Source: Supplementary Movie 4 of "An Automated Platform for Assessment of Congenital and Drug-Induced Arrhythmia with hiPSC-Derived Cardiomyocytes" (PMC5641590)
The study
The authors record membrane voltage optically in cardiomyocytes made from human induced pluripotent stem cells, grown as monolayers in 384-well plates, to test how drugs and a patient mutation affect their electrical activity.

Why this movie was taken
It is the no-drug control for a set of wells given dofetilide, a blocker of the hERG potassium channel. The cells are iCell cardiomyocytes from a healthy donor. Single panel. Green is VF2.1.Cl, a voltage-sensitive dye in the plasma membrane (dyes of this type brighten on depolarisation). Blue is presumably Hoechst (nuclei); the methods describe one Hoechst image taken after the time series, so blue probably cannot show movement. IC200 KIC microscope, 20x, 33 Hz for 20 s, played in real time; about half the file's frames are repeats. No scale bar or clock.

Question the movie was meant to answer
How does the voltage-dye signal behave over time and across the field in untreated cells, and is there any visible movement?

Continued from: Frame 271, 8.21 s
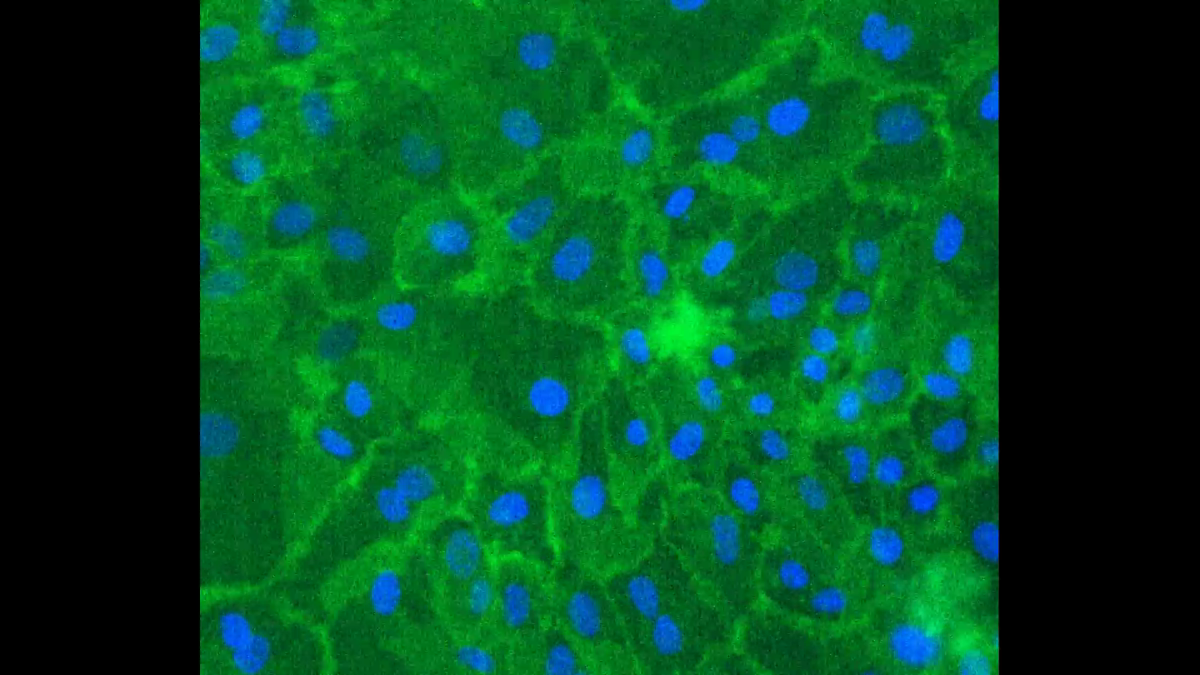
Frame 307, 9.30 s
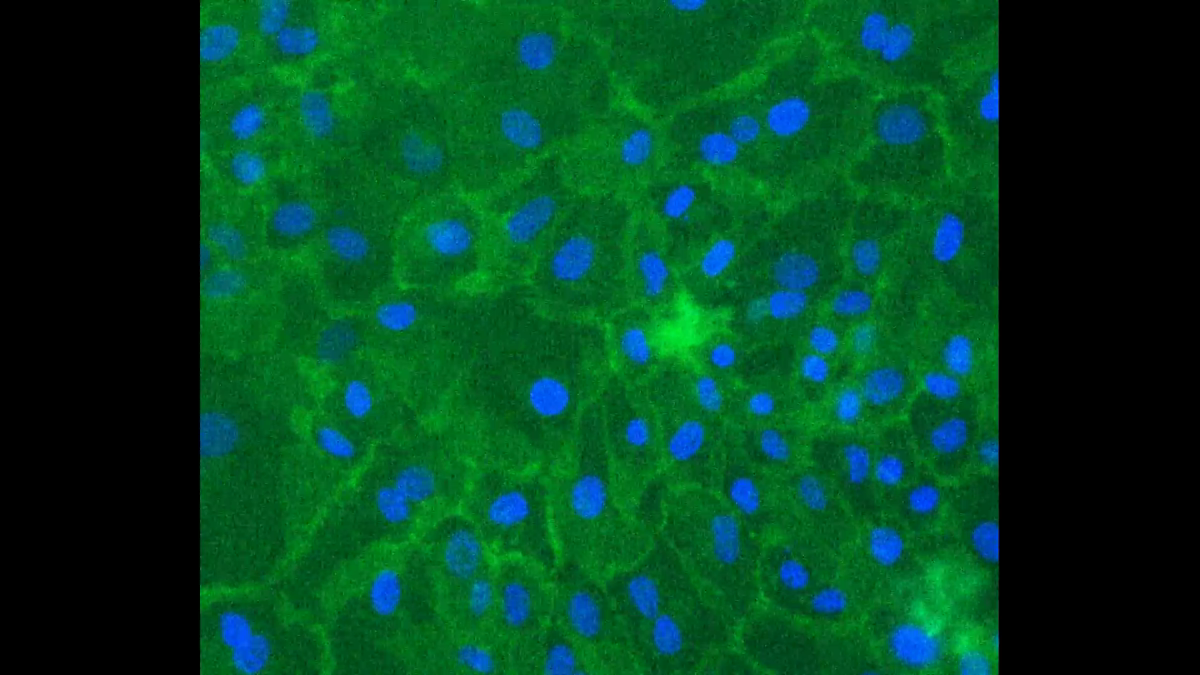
The sheet contracts, repolarises and settles into diastole. VF2.1.Cl declines from its peak near 8.25 s, passes half at about 8.70 s, is near rest by 8.79 s and stays low to 9.30 s. Depolarisation again lasts about 0.5 s to half and 0.6 s to near-complete repolarisation, and four repolarisation cycles since 2.11 s average about 1.65 s, matching the upstrokes. Plateau and recovery repeat with no lengthening large enough to see, as expected while hERG is unblocked, and no afterdepolarisation appears. In human stem-cell cardiomyocytes IKr is also important for how negative the membrane becomes at rest (PMC3396384), so the repeatable return to baseline may partly depend on the same channel.

The dim area around the large round nucleus darkens with its neighbours by a similar fraction of its brightness, which favours thin or weakly stained membrane in a coupled sheet.

Outlines are most displaced near 8.45 s, halfway back by about 8.7 s and close to rest by about 8.9 s. The crowded region moves too, on the same schedule but through shorter distances than the flatter cells farthest from it.

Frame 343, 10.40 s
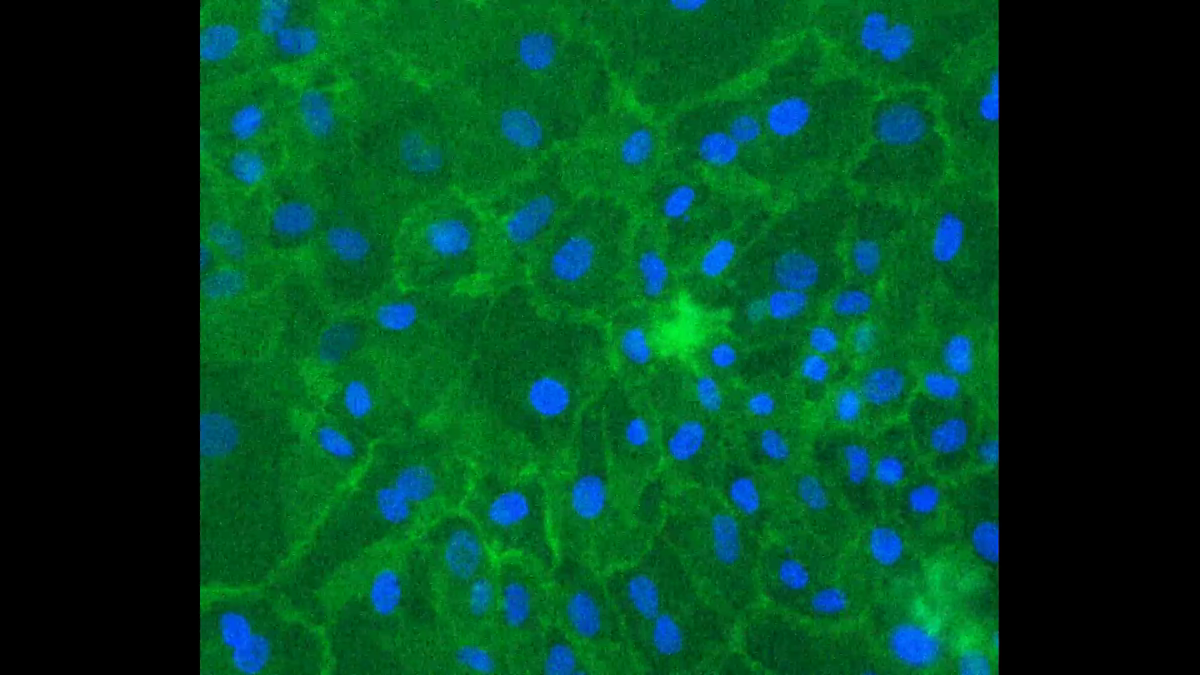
The sheet fires, contracts and is almost repolarised at 10.40 s. VF2.1.Cl creeps up through late diastole, jumps between 9.79 and 9.85 s, declines along the plateau, passes half at about 10.34 s and is near rest by about 10.44 s. Depolarisation again lasts about 0.5 s to half and 0.6 s to near-complete repolarisation, and five upstroke cycles average about 1.64 s, near 37 beats per minute, so control rhythm and repolarisation are holding.

Outlines around the large pale cell, in the cells below the dense central patch and elsewhere in the field shift soon after the upstroke. They are most displaced near 10.03 s and about 70% of the way back at 10.40 s, so the bent borders seen then are late in relaxation. The same timing has followed every upstroke so far: movement starts within about 0.1 s, peaks at about 0.25 s and is half reversed at about 0.5 s. Such regularity, with neighbouring areas moving in different directions while the nuclei hold still as a probable single image, establishes contraction. Calcium is the likely trigger, but nothing here reports it.

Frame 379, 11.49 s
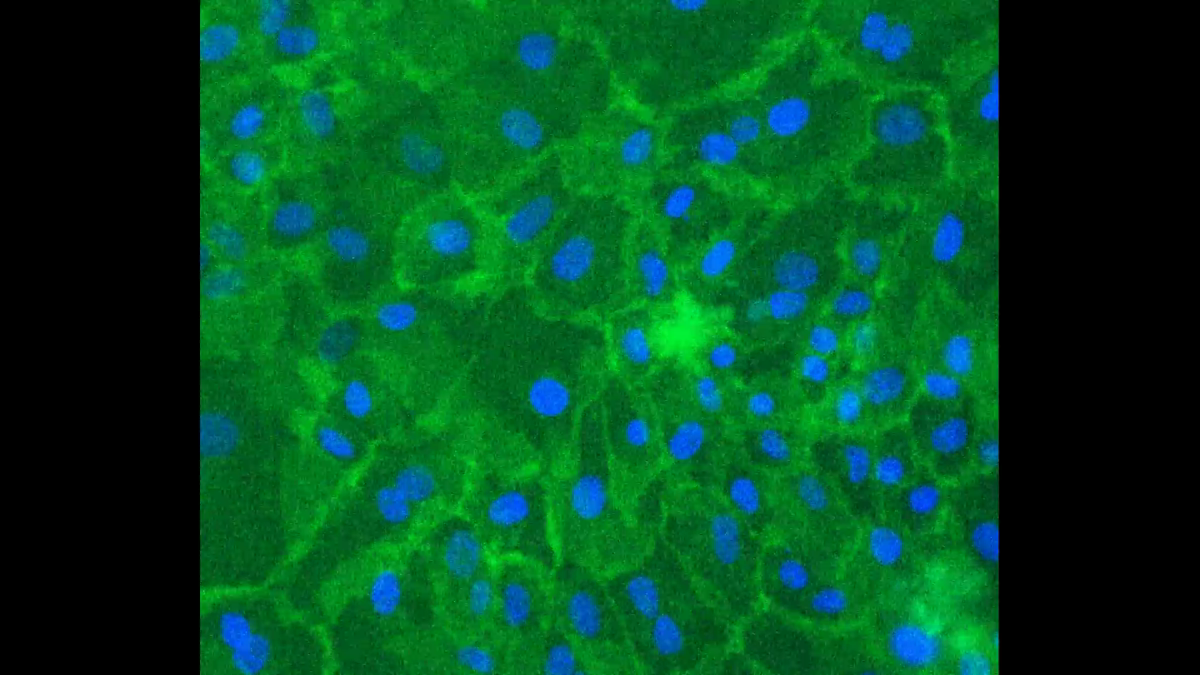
The sheet relaxes, rests and fires another action potential. About 30% of the contraction remains at 10.40 s and is mostly gone by 10.5 s, as the tail of repolarisation ends; a slight residue fades over the next few tenths of a second. Relaxation this close behind the voltage probably reflects calcium being cleared by the sarcoplasmic reticulum and sodium–calcium exchanger as calcium entry stops.

VF2.1.Cl is lowest near 10.6 s, then creeps up to 11.43 s by about 8% of an action potential. The outlines are nearly still for most of this time, so the creep is better read as slow diastolic depolarisation than as movement. It then ends in an upstroke, with the whole field bright by 11.49 s, along borders and over cell bodies. No extra depolarisation interrupts the rest.

Six upstroke cycles average about 1.64 s, near 37 beats per minute, and differences between cycles stay within the sampling. At 11.49 s the dye is already near its peak while the outlines have moved only about a tenth of the way, showing the lag between excitation and shortening.

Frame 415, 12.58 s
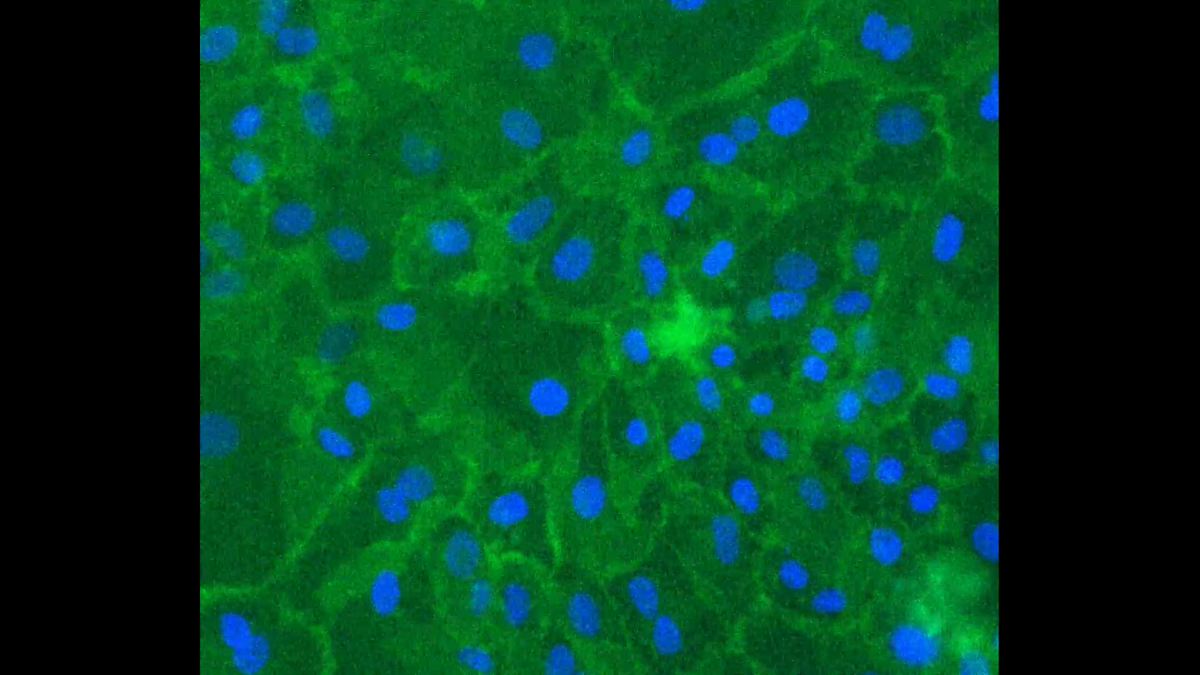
The sheet completes this action potential and its contraction, then rests. VF2.1.Cl peaks near 11.5 s, declines along the plateau, passes half at about 11.96 s, is near rest by 12.07 s and stays low to 12.58 s, with only the first slight rise of diastole. Depolarisation again lasts about 0.5 s to half and 0.6 s to near-complete repolarisation. Six repolarisation cycles since 2.11 s average about 1.64 s, so downstrokes keep pace with upstrokes and the plateau is not visibly lengthening.

The crowded region repolarises in step with the larger, flatter cells, although cells that differ this much could have different intrinsic durations. Gap-junction current probably pulls them toward a common time course. No afterdepolarisation follows.

Both regions also shorten together. Their outlines are most displaced near 11.7 s, halfway back by about 12.0 s and close to rest by about 12.15 s. The altered borders at 11.85 to 12.04 s are therefore cells relaxing, and by 12.58 s they lie where they began. The flatter cells farthest from the crowded region travel farther, perhaps because they are less confined by neighbours or better aligned.

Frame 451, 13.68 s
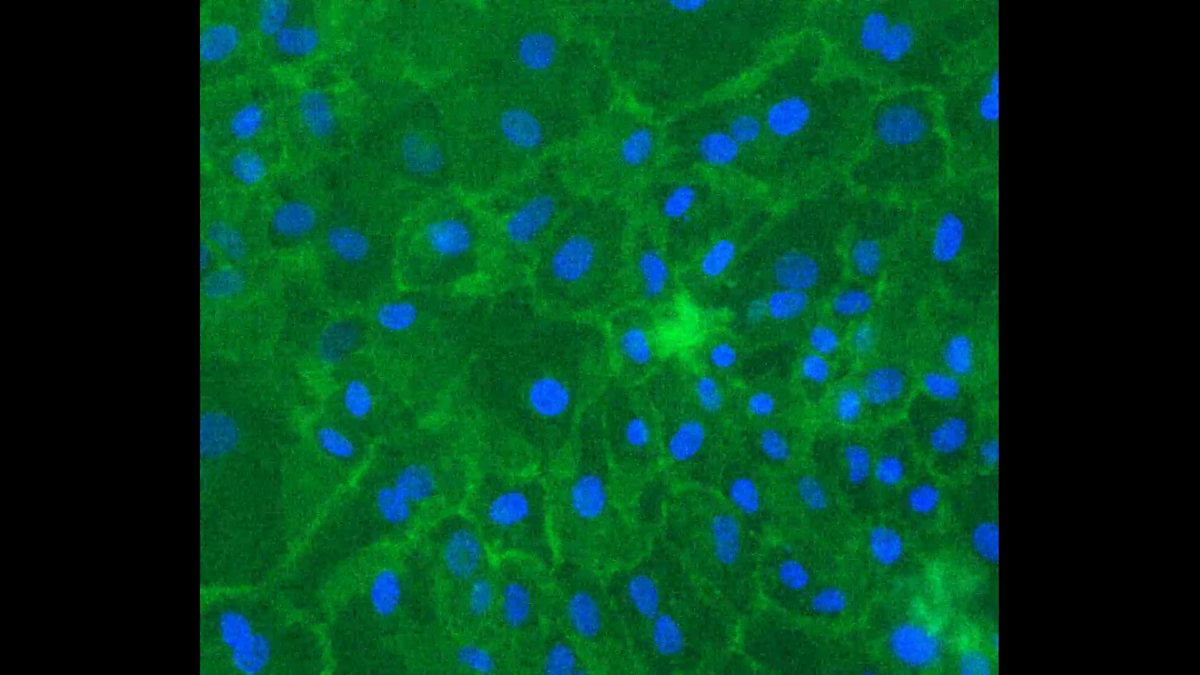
The sheet rests, fires, contracts and is almost repolarised by 13.68 s. VF2.1.Cl creeps up in late diastole, jumps between 13.02 and 13.13 s, declines along the plateau, passes half at about 13.59 s and is near rest by about 13.7 s, so depolarisation again lasts about 0.5 s to half and 0.6 s to near-complete repolarisation. Seven upstroke cycles average about 1.64 s, near 37 beats per minute. Any slow drift in rate would have accumulated over these cycles, so the narrow range points to a stable pacemaker drive and, as expected without hERG block, no visible delay in repolarisation.

Outlines across the field are most displaced near 13.3 s, during the plateau, halfway back by about 13.6 s and about three-quarters of the way back at 13.68 s. The bent borders beside and below the central patch at 13.68 s are thus the end of relaxation. Peak displacement is about the same size as in earlier beats, so each action potential seems to trigger a similar mechanical response. The nuclei do not follow, as expected of a single image.

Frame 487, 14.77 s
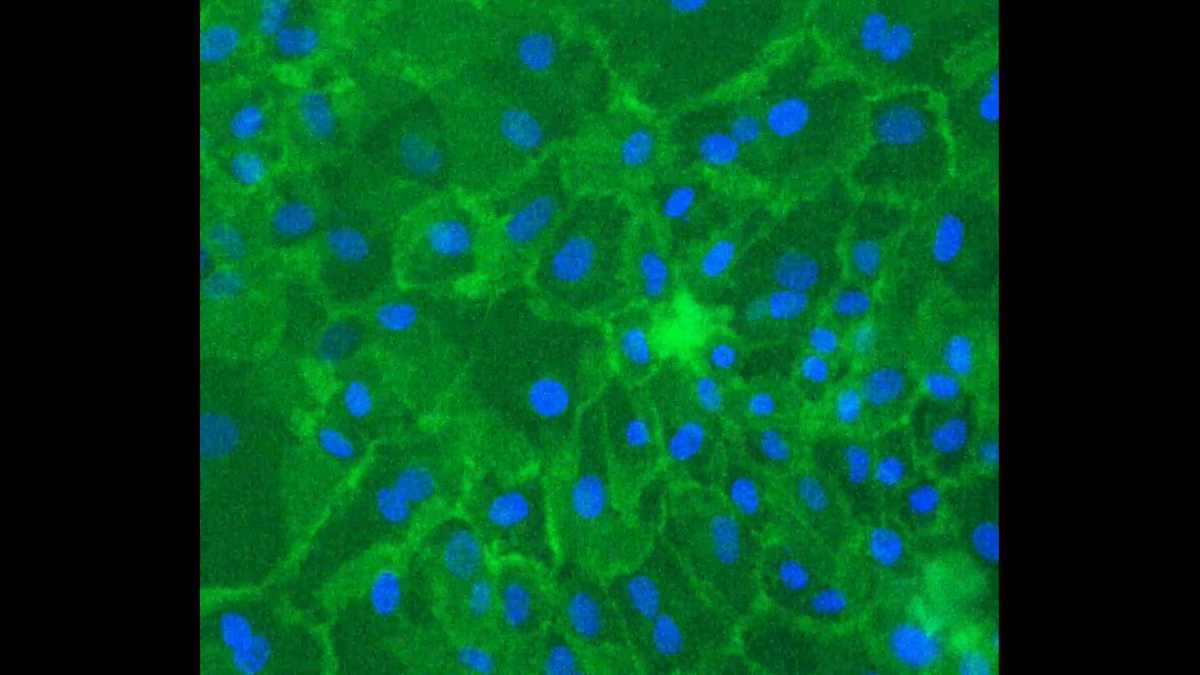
The sheet finishes relaxing, rests and fires another action potential. About a quarter of the contraction remains at 13.68 s, and most of that is gone by 13.86 s; the outlines, including those of the elongated cells below the dense central patch, are then close to their resting shape and change little until the next beat. Relaxation therefore ends soon after repolarisation, probably as calcium is cleared from the cytosol.

VF2.1.Cl reaches its minimum near 14.0 s and creeps up to 14.65 s by about 8 to 9% of an action potential, fitting slow diastolic depolarisation. No extra depolarisation interrupts it. At 14.71 s the whole field is caught partway up, at about 60% of peak, with only a slight difference from one side to the other, and by 14.77 s it is bright. Near-simultaneous excitation of crowded and flat cells fits strong gap-junction coupling.

Eight upstroke cycles average about 1.64 s, near 37 beats per minute. By 14.77 s the outlines have already moved about 40% of the way to their peak, so shortening has begun within about 0.1 s of the upstroke.

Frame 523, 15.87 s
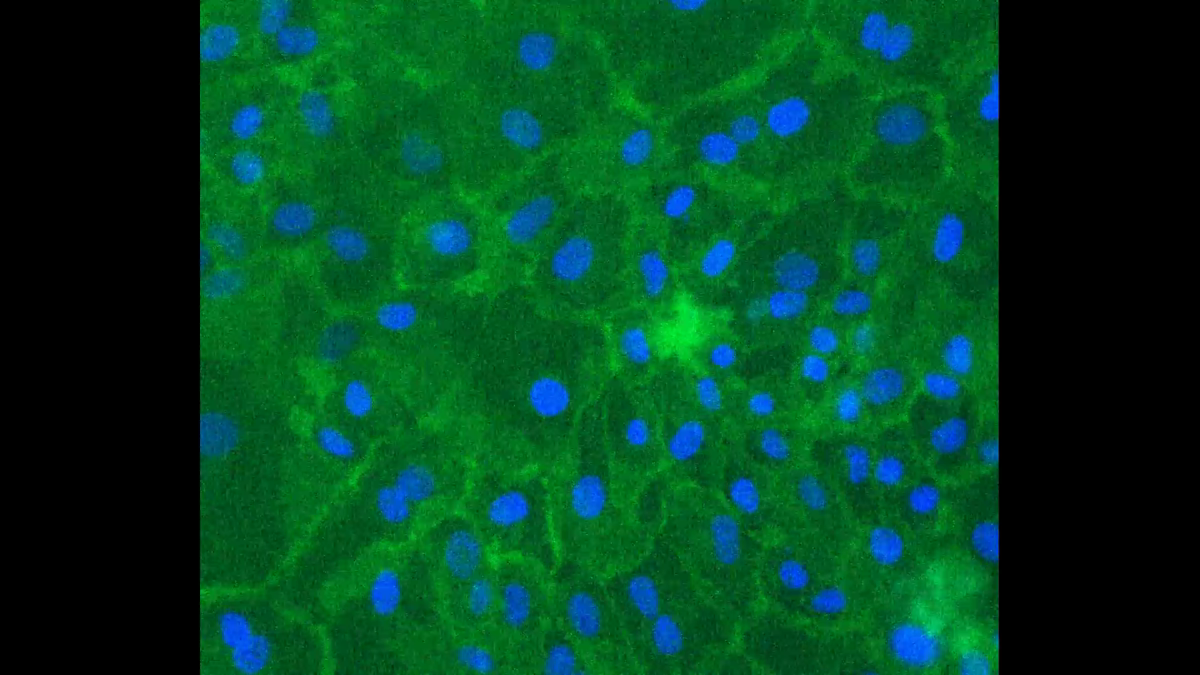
The sheet completes this action potential and its contraction, then settles into diastole. VF2.1.Cl peaks near 14.8 s, declines along the plateau, passes half at about 15.21 s, is near rest by 15.32 s and is only beginning its slow diastolic rise by 15.87 s. Depolarisation again lasts about 0.5 s to half and 0.6 s to near-complete repolarisation. Eight repolarisation cycles since 2.11 s average about 1.64 s, matching the upstrokes. Potassium currents, probably including IKr, are ending every plateau on schedule, and no afterdepolarisation follows.

Outlines across the field are most displaced near 14.95 s, are halfway back by about 15.2 s and are close to rest by about 15.4 s. In the elongated cells below the dense central patch, borders at 15.14 to 15.32 s are on their way back, not at their greatest displacement. By 15.87 s the outlines lie where they rest between beats, so there is no net displacement.

Movement cannot explain the field-wide brightness cycle, because the dye peaks while the outlines are still near rest and fades while they are most displaced.

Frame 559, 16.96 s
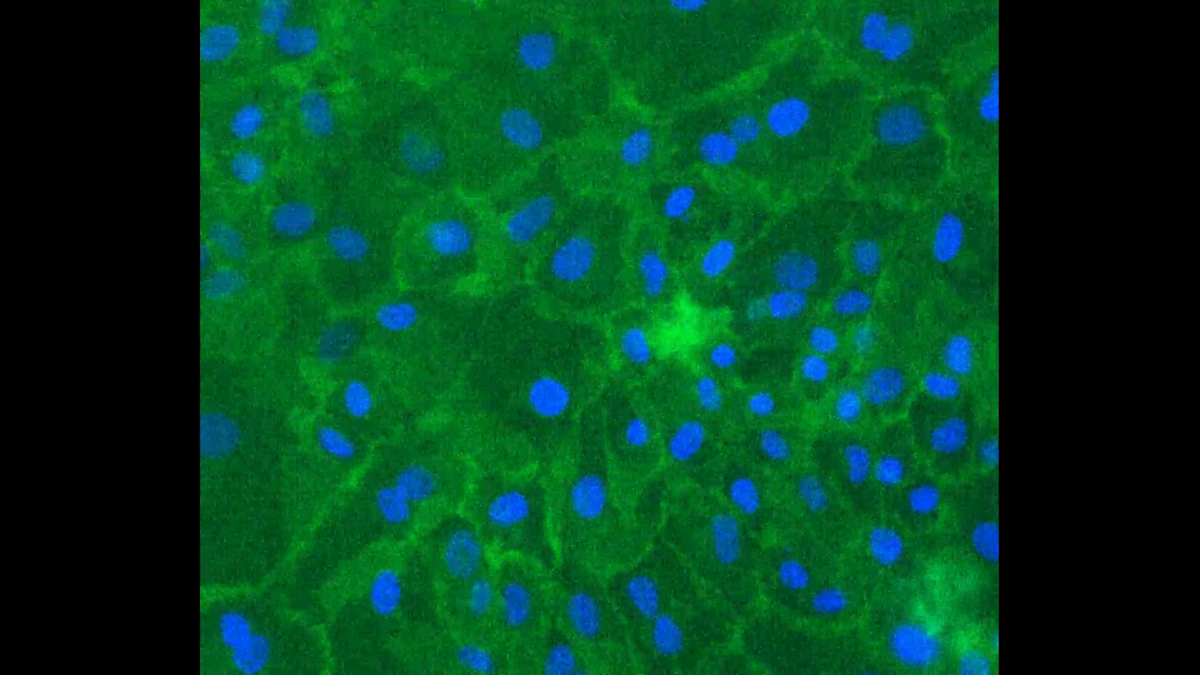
The sheet ends its diastole, fires, contracts and is almost repolarised by 16.96 s. VF2.1.Cl creeps up by about 8% of an action potential before the upstroke between 16.29 and 16.35 s, declines along the plateau, passes half at about 16.84 s and is near rest by 16.94 s. Depolarisation again lasts about 0.5 s to half and 0.6 s to near-complete repolarisation. Nine upstroke cycles average about 1.63 s, near 37 beats per minute. The pacemaker drive and the currents that end the plateau have thus held steady, with no extra depolarisation.

At 16.35 s the dye is bright but the outlines are still near rest. They are most displaced near 16.6 s and about three-quarters of the way back at 16.96 s. The bent borders of the elongated cells below the dense central patch at 16.96 s are therefore late in relaxation; the peak was on the plateau. On the opposite side of the field from the crowded region, stained membrane near the edge visibly slides and returns in this single beat. Calcium entering during the plateau, with release from internal stores, is the probable trigger.

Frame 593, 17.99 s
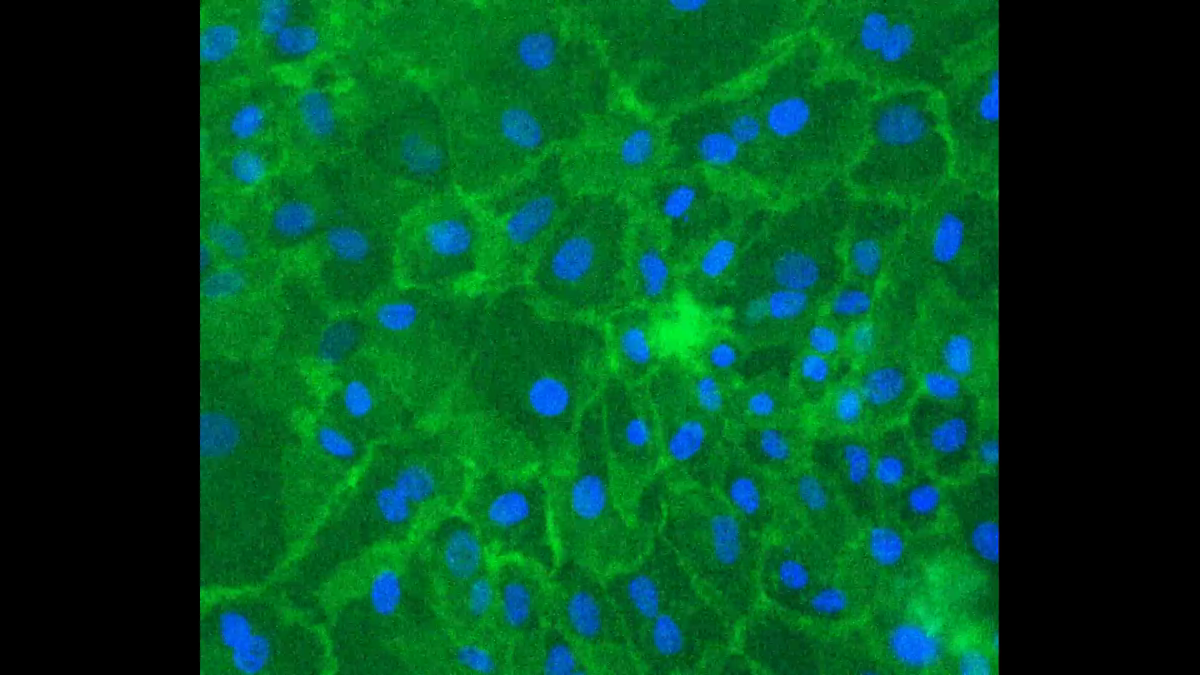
The sheet finishes relaxing, rests and fires another action potential. About a quarter of the contraction remains at 16.96 s and most of that has gone by about 17.05 s, close behind repolarisation; the outlines then stay near rest. In cardiomyocytes generally, this relaxation follows calcium's return to the sarcoplasmic reticulum and its extrusion by sodium–calcium exchange.

VF2.1.Cl is lowest near 17.1 s and creeps up to about 17.9 s by about 8% of an action potential, again fitting slow diastolic depolarisation, with no extra event on the way. It then brightens along borders and over cell bodies by 17.99 s, with no resolvable front. Ten upstroke cycles average about 1.63 s, near 37 beats per minute. The resting and peak brightness have each sunk by about 1.5% since the early beats, probably through bleaching, but the size of the rise is almost unchanged. Neither the cells' excitability nor the dye's response has visibly run down.

At 17.99 s the dye is at its peak while the outlines have moved only about a fifth of the way, so shortening again lags excitation.

